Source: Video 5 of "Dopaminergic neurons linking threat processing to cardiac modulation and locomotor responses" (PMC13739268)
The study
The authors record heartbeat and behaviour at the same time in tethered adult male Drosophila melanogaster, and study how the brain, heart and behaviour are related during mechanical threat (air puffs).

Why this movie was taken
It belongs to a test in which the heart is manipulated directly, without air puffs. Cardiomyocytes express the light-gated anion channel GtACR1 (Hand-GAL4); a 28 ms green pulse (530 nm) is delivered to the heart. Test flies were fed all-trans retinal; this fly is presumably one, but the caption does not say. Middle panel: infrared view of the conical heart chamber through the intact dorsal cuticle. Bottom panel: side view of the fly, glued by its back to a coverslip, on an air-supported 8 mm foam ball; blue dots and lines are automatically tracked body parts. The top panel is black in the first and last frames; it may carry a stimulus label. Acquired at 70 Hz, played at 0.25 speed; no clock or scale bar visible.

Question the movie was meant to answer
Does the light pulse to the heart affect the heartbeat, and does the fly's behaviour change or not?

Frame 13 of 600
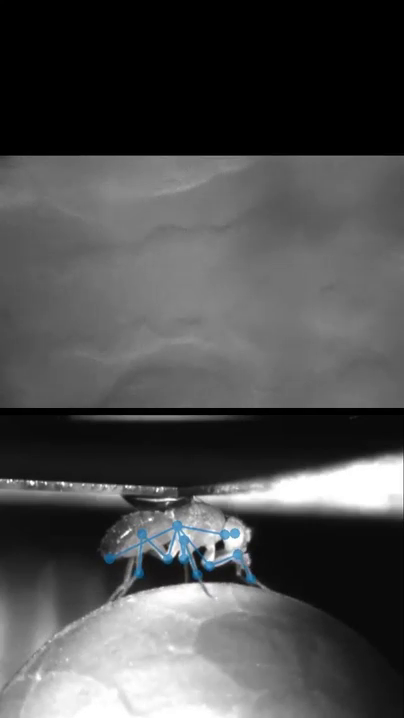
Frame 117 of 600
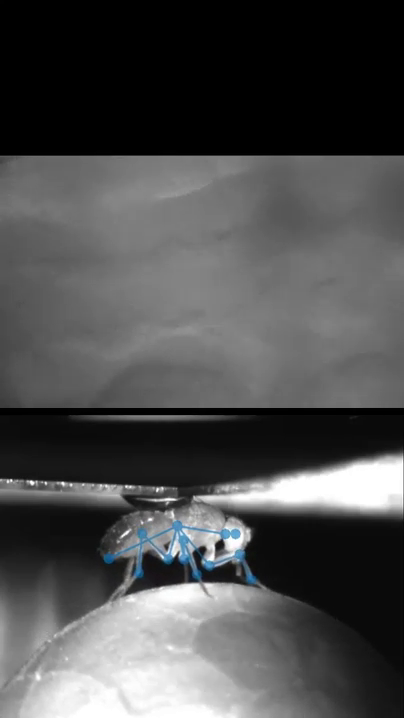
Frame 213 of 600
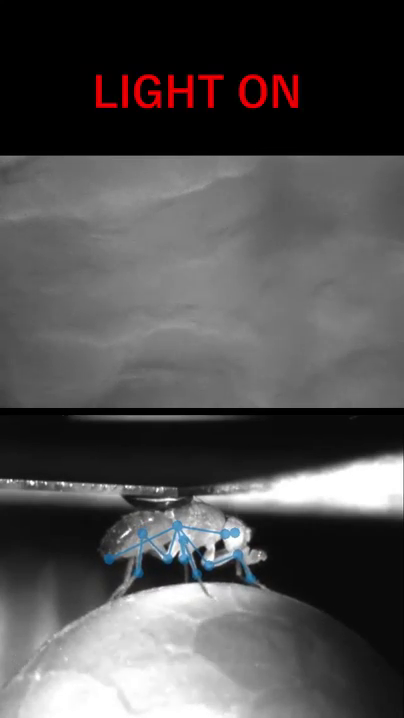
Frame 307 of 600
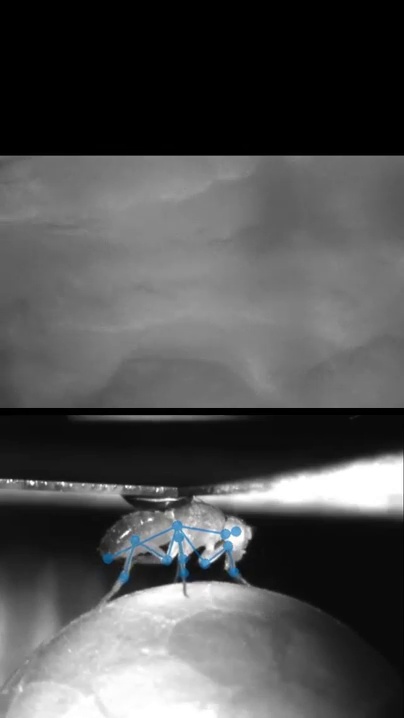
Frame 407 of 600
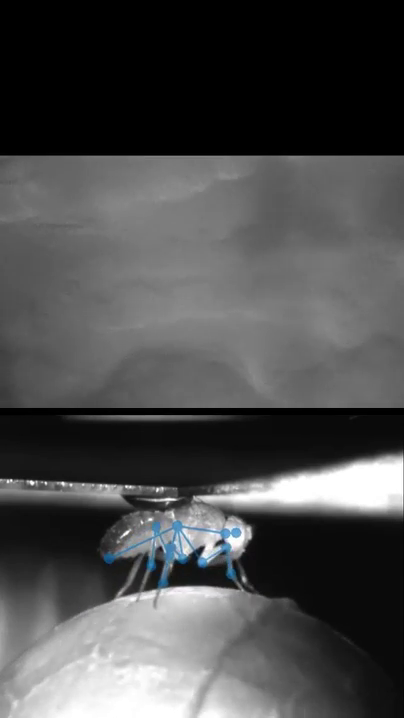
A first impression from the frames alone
A 28 ms pulse is followed by a relaxed arrest of about 0.35 s, with no triggered contraction. Seen: after the flash the two wall lines stay almost still in the wide position until about frame 250 to 254, and roughly two expected beats are missing. No similar pause occurs elsewhere. The arrest lasts more than ten times longer than the light. Known: GtACR1 has a slow closing component in rabbit heart cells (PMC6304430), where brief pulses can also trigger a beat by depolarising the cell. Here no forced beat is seen. Inference: the current clamps the membrane near a relaxed level, or pacemaker restart takes longer than channel closing.

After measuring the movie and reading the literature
Brief light flash, long heart pause in flies
Around a 28-millisecond light flash, the heart of one fly carrying a light-gated channel stayed relaxed for about 0.36 seconds with no extra contraction, an arrest the source paper already reports, although in the movie as shown the heart misses its beat slightly before the flash appears.

First, what could not be tested or went against the light: no retinal-free movie exists, there is one pulse in one fly, and on the displayed clock the heart departs from its rhythm before the flash.

The pause itself is real. This heart contracts about every 0.18 s. After a contraction starting at distinct heart image 108.7, the chamber relaxes and next contracts at about image 149, 0.58 s later, so about two beats are lost. From displayed flash to restart is about 0.36 s. Two independent trackers agree that wall motion falls about tenfold from its earlier level and that no forced contraction follows the flash. New images keep arriving, so the panel is not frozen. 'Wide' is too strong: the chamber is relaxed but below its earlier peaks.

Timing weakens the causal reading. In 9 of 9 earlier beats, contraction began 5.35-6.4 images after relaxation onset. The failing beat was due 1-1.5 images before the displayed flash, and its relaxation was already slow about 6 images before it. Methods say that the cameras were triggered together, but the displayed streams hold 355 and 352 distinct images, so a panel offset is plausible, not proven. Prolonged diastoles also occur without cardiac GtACR1: 31 kept frames against 11-17 in Video 1, and 18 images against usually 9-13 in Video 4, the latter again beginning before its label. I favour a light-evoked arrest at about 65%, leaning on the authors' group data.

One further detail: the first contraction after the pause runs right to left, unlike 9 of 9 before it, by both trackers. But 2 of 15 later contractions run that way, and the second, at image 254, has no flash. One event cannot separate a light effect from a spontaneous reversal.

The source paper already states that these pulses transiently arrest the heart in diastole, and its captions list an M-mode, retinal-free controls and beat intervals. I saw no figure image. In this movie the lost time, about 0.38 s, far exceeds the 20-23 ms the pulse was chosen to mimic; how typical that is I cannot tell.

Slow GtACR1 closing in rabbit cells makes an arrest outlasting the light unsurprising. Whether the cells are held near rest or depolarised, as in larval fly hearts, is untested. Verdict: observation confirmed, interpretation partly supported, main result already published.

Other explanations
1. Spontaneous or behaviour-linked diastolic pause or heartbeat reversal that began just before the light (about 25%). For: pre-flash timing; long diastoles in Videos 1 and 4 without cardiac GtACR1; reversed first beat, and another reversed one at u254 without light; proboscis out and abdomen shifting beforehand. Against: only pause in 5 s; authors' retinal-dependent group effect.
2. The light also switches the leading end of the heart (about 15%, compatible with the leading explanation). Against: u254.
3. Depolarising arrest, as in rabbit and zebrafish and larval fly hearts, rather than a clamp near rest: untestable without voltage; one pulse, during relaxation, makes the missing forced beat weak evidence.
4. Frozen or repeated panel: rejected, distinct images continue through the pause.
5. Light effect independent of GtACR1: no control movie; the paper's retinal-free group argues against it for heart rate.

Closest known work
PMC13739268 (source, passages opened): same manipulation, same arrest in diastole; this is the nearest. Left over: arrest length in this movie, no forced beat, restart direction.
PMC6789470 (passages opened): GtACR1/2 in larval fly hearts; low light raises rate, light depolarises and can stop beating. Same channel, species; larval, long light.
PMC7324573 (passages opened): NpHR arrest in intact flies with recovery; adult inhibition only occasional, 1-2 s. Chloride pump, long light.
PMC6304430 (passages opened): GtACR1 in rabbit and zebrafish; arrest by depolarisation, slow closing, brief pulses trigger beats.
PMC5024162 (search hit, not opened): anion channelrhodopsins silence rat cardiomyocytes.
PMC6121077, PMC2944847 (search hits, not opened): mosquito hearts alternate direction spontaneously. Reversal in adult Drosophila is background knowledge; my searches retrieved no paper on it.

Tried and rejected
Frozen panel: rejected. Camera offset from shared 10 Hz flicker or block regression: periodic and ambiguous, no usable value. Green flash in the heart panel: no colour or clear brightness step, so no own time mark. Smoothing or gradient bias as cause of the pre-flash slowing: rejected, a second tracker gives the same. Whole-record lag estimates after the pause: correlations too weak. Video 1/4 first attempt ran out of memory, redone. Video 2 beat detection failed. Corrected from my earlier version: Video 1's long interval is about twice its usual one or more, and I no longer set aside the reversed contraction at u254.

